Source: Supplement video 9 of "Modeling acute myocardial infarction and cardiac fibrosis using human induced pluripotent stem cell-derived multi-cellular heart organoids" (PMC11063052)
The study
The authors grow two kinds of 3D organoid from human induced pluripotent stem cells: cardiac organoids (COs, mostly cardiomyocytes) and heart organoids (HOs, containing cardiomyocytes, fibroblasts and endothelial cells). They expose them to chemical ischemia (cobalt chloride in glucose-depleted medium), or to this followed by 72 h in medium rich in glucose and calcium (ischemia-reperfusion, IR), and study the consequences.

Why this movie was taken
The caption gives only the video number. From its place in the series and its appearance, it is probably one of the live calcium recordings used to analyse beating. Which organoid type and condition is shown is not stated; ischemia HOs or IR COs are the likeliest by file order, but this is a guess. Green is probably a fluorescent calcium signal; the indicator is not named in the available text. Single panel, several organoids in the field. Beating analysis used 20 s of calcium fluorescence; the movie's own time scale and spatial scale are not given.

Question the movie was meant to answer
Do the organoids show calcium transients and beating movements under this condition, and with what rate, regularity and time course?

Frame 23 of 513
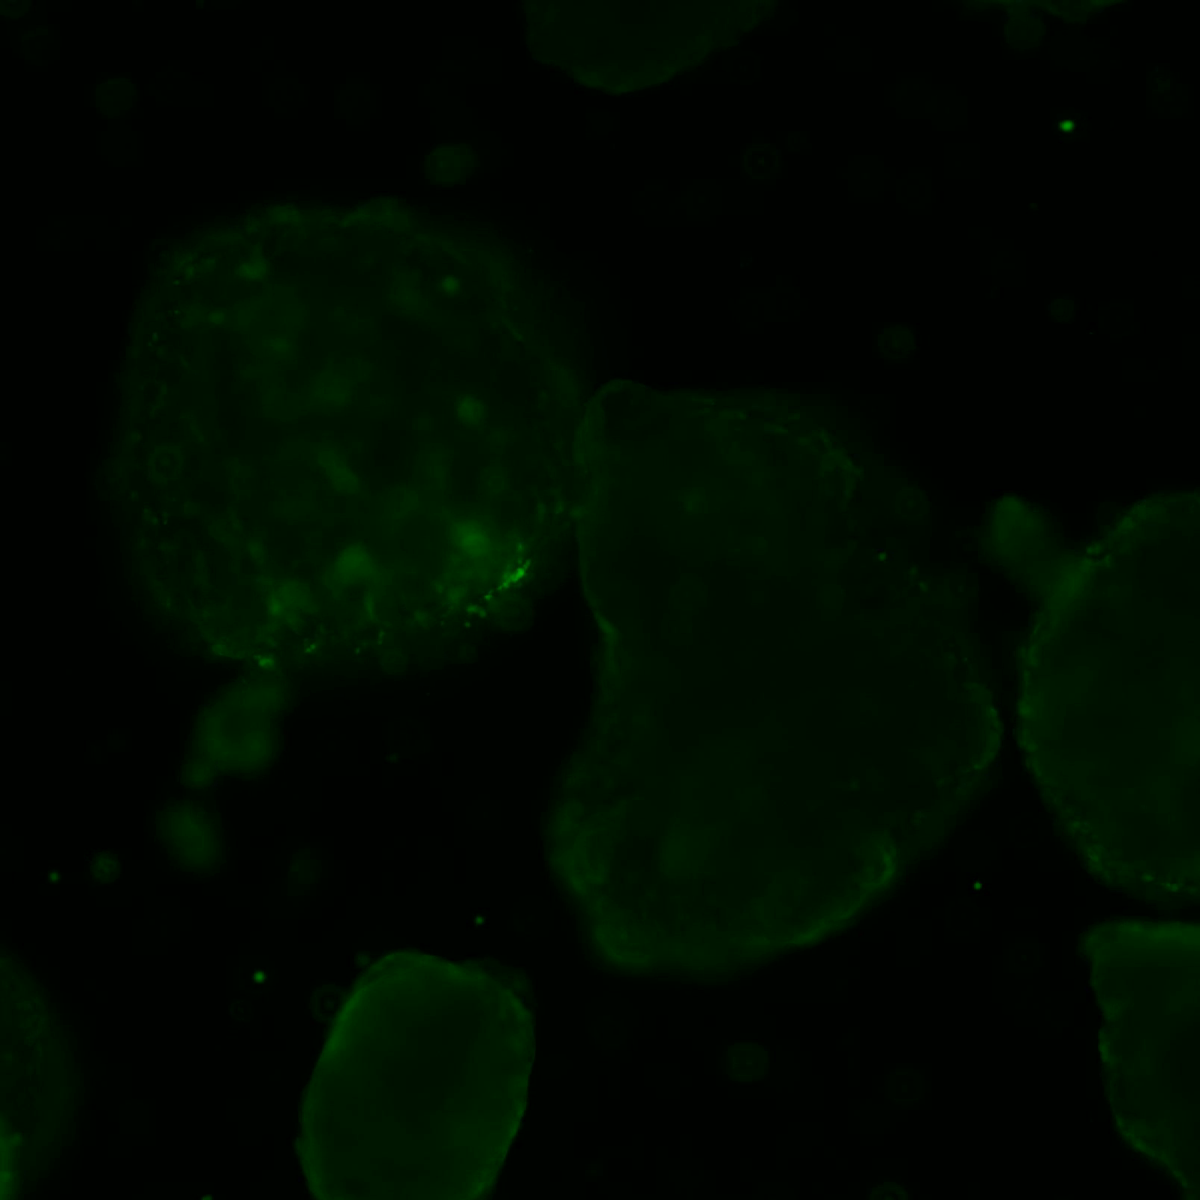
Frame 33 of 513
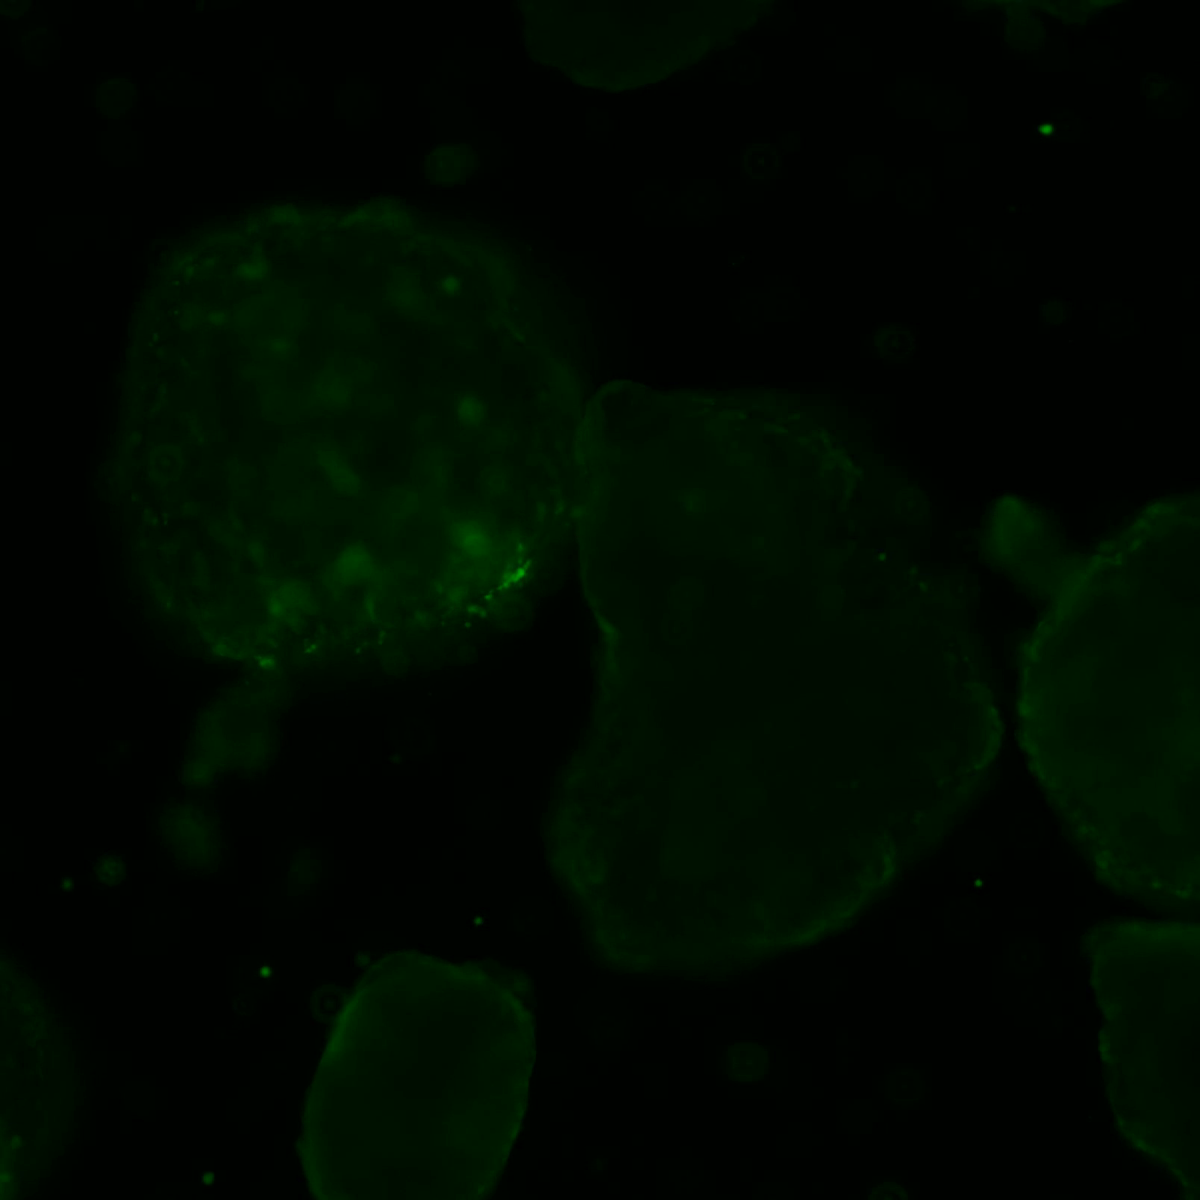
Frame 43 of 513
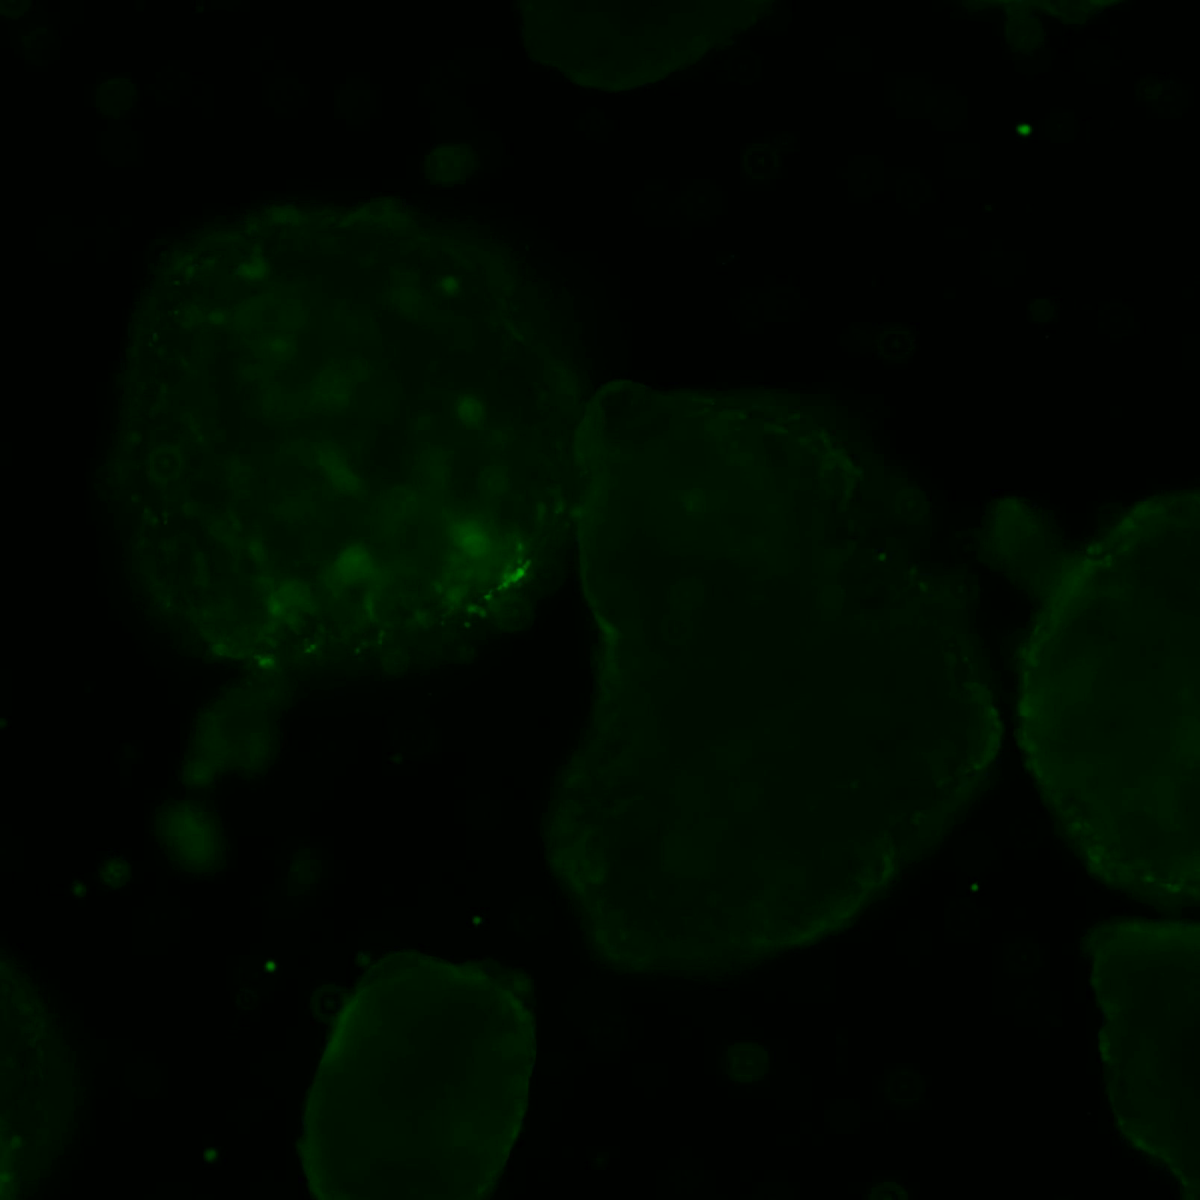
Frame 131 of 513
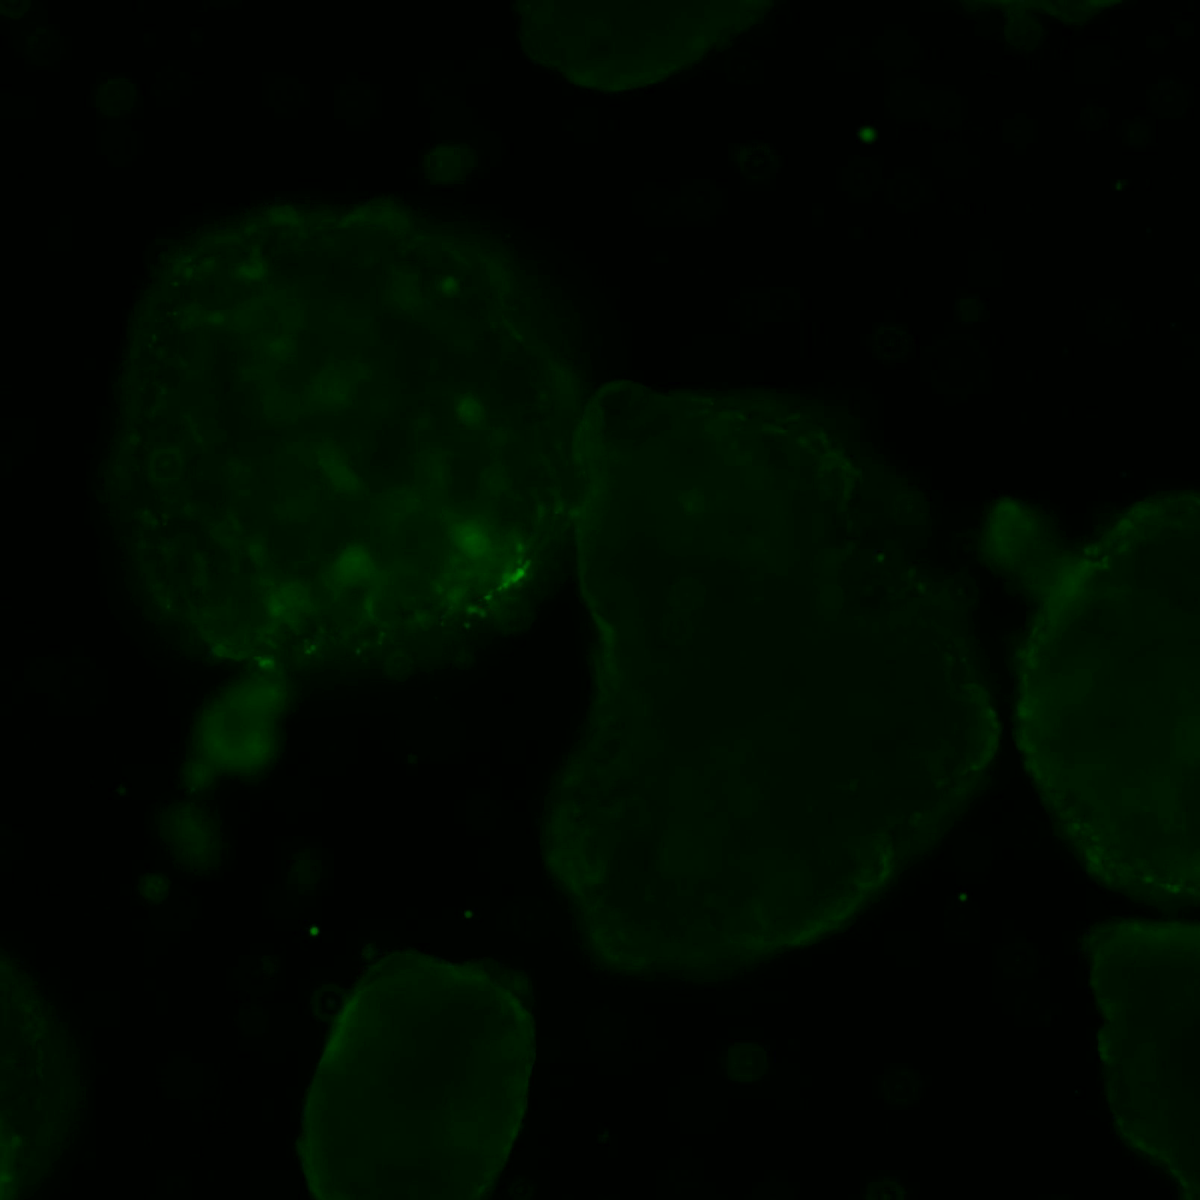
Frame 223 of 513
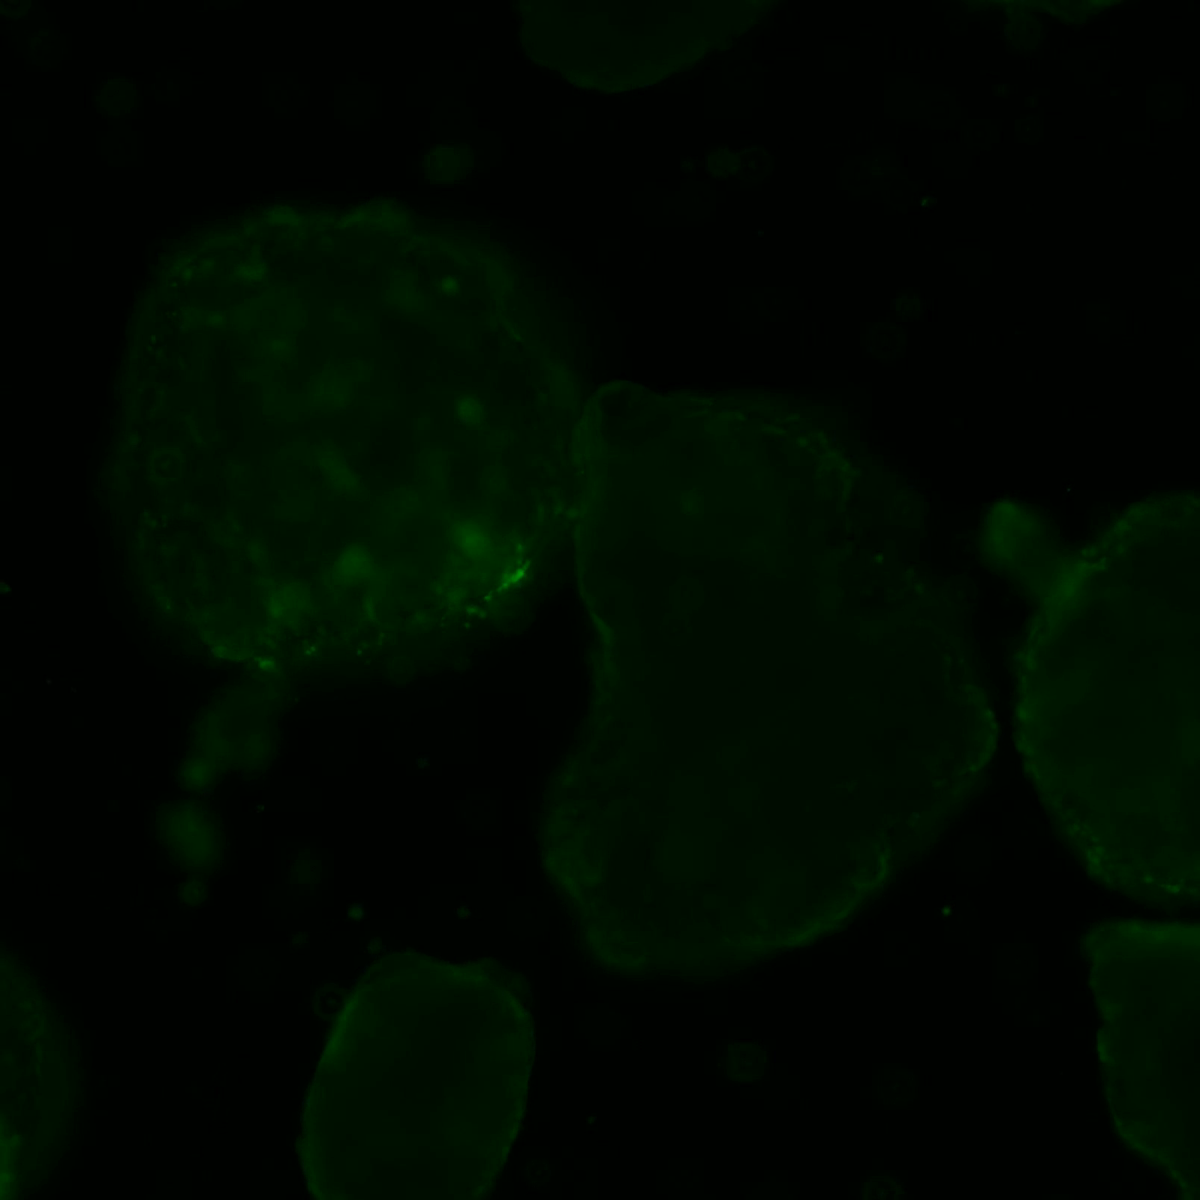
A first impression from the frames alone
Size of the calcium transient does not predict visible shortening. The right-hand organoid rises by only about a tenth in calcium signal, yet its margins draw in with every beat. The oval and the lower lobe (a rise of nearly half) brighten more strongly but barely move. In the kymograph the oval's upper edge stays flat through all 12 transients. Possible causes are calcium release uncoupled from force (low ATP, acidosis, myofilament damage), a stiff fibroblast-rich matrix, shortening out of the focal plane, or different dye loading and background hiding the true calcium change. In a model of ischemic injury and fibrosis, the dissociation itself would be a useful readout.

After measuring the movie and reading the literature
One faint-flashing mini-heart moves the most
In one movie of mini-hearts starved to mimic a heart attack, one of seven tracked regions moved strongly with almost no calcium flash while two brightly flashing ones hardly moved; the cause is untested, and mini-hearts cut off by the picture edge and an uncalibrated dye could explain it.

The cause of the mismatch could not be tested: there is no calibrated calcium, force or whole-organoid motion in these files. What can be tested is whether it is there, and it is, in one extreme organoid out of seven tracked regions.

The movie shows heart organoids after chemical ischemia; the same field appears in Fig. S10. Background-subtracted calcium rises by 0.12 in the right organoid, 0.79 in the oval and 0.63 in the lower lobe. Texture tracking gives beat-locked movements of 4.4, 1.1 and 0.8 px, against 0.14 px in the silent upper lobe. The right organoid's margins move inward by a median of 3.3 px, visible in an overlay of rest and peak. The edge method recovered known shifts. The other regions do not all follow: the top organoid moves 3.5 px on an intermediate signal, and the silent lobe is still.

'Shortening' is too strong. The right organoid is cut off by the frame, mainly translates, and its visible interior gives positive strain. Its calcium is patchy: 0.05 at the left rim, about 0.2 at other margins, 1.03 in an attached bud. The oval is also cut off, and the lower lobe is fused to inactive tissue. FLIPR Calcium 6 is single-intensity, seen at 10X. Yet static background alone is a poor explanation, since resting brightness is similar in right and oval (17.1 and 14.5).

The other movies give mixed evidence. In pixels, a control heart organoid with a signal of 0.63 moves only 0.76 px, but it is small; once motion is divided by size, motion follows calcium in rank in both control movies (3 of 3 and 4 of 4). It does not in reperfused heart organoids or clearly in ischemic cardiac organoids. That leans towards an injury effect and against my technical explanation, but the correction was made afterwards, the numbers are tiny, and sizes in the present movie are unreliable because of cropping. In pixels ischemic cardiac organoids are no more scattered than controls, and the one with the largest signal moves most.

In what was examined, the paper does not pair calcium with movement: Fig. 6G plots calcium by group, Fig. 7F contraction in control and fibrosis only. PMC5754453 already states that motion and calcium cannot be deduced from each other in iPSC cardiomyocytes; PMC10884022 shows force changing at constant calcium with preload.

Verdict: a real mismatch of a known kind, resting on one cropped organoid; geometry and dye limits are likeliest, injury-driven uncoupling possible and untested.

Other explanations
1. Injury-driven uncoupling of calcium from force in the oval and lower lobe: about 20%. For: the movie is ischemia HO; mismatch is largest here; both control movies are rank-ordered by calcium after size correction. Against: in pixels ischemia CO is no more spread than controls, and its largest dF/F moves most; the top organoid in the same dish moves well; 3-4 organoids per control movie, one movie per condition, and the size correction was made after seeing the data. No ATP, pH or force data.
2. Stiff fibroblast-rich matrix: about 8%. For: HOs contain fibroblasts. Against: the paper shows collagen build-up in the later IR-fibrosis stage. Stiffness untested.
3. Shortening out of the focal plane: untestable in one plane; can add to the best explanation.
4. The right organoid is moved passively by a neighbour or flow: about 5%. Against: motion follows its own calcium (r 0.92) and both margins move in. An unseen active part of the same organoid is not excluded.
5. Tracking error from brightness or drift: under 5%. The silent lobe gives 0.1-0.2 px.

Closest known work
PMC5754453 (opened in passages), the nearest: contraction and Fluo-4 calcium from the same videos of iPSC cardiomyocytes; concludes they go together but one cannot be deduced from the other. Same conclusion and approach; differs in comparing mainly durations and timing, in cells, with no ischemia. Left as new: one ischemia-treated organoid dish in which the amplitude mismatch is large.
PMC10884022 (opened in passages): force and ratiometric calcium in human heart slices; high preload raises force about 75% with no change in peak calcium, while across pacing rates the two correlate very well. Same principle; measured force, different tissue.
PMC11882745 (abstract only): hypoxia/reoxygenation lowers beat amplitude in ventricular cardiac organoids.
PMC10952556 (abstract only): motion artefacts in optical mapping.

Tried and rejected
First motion run on all patches exited with no output. First displacement map used weakly textured patches and inflated interior values; replaced by correlation-filtered tracking. Outward edge motion of round organoid, oval and lower lobe rejected as probable halo brightening, since texture moves only about 0.5-1 px. Automatic segmentation kept two organoids per movie; replaced by hand-drawn regions. Saturation rejected: main maximum 165-169; at most 0.4% elsewhere. My first draft said controls show the mismatch too; dividing by size removes it, so that claim is withdrawn. Calcium-to-motion delay not pursued because frames are repeated.

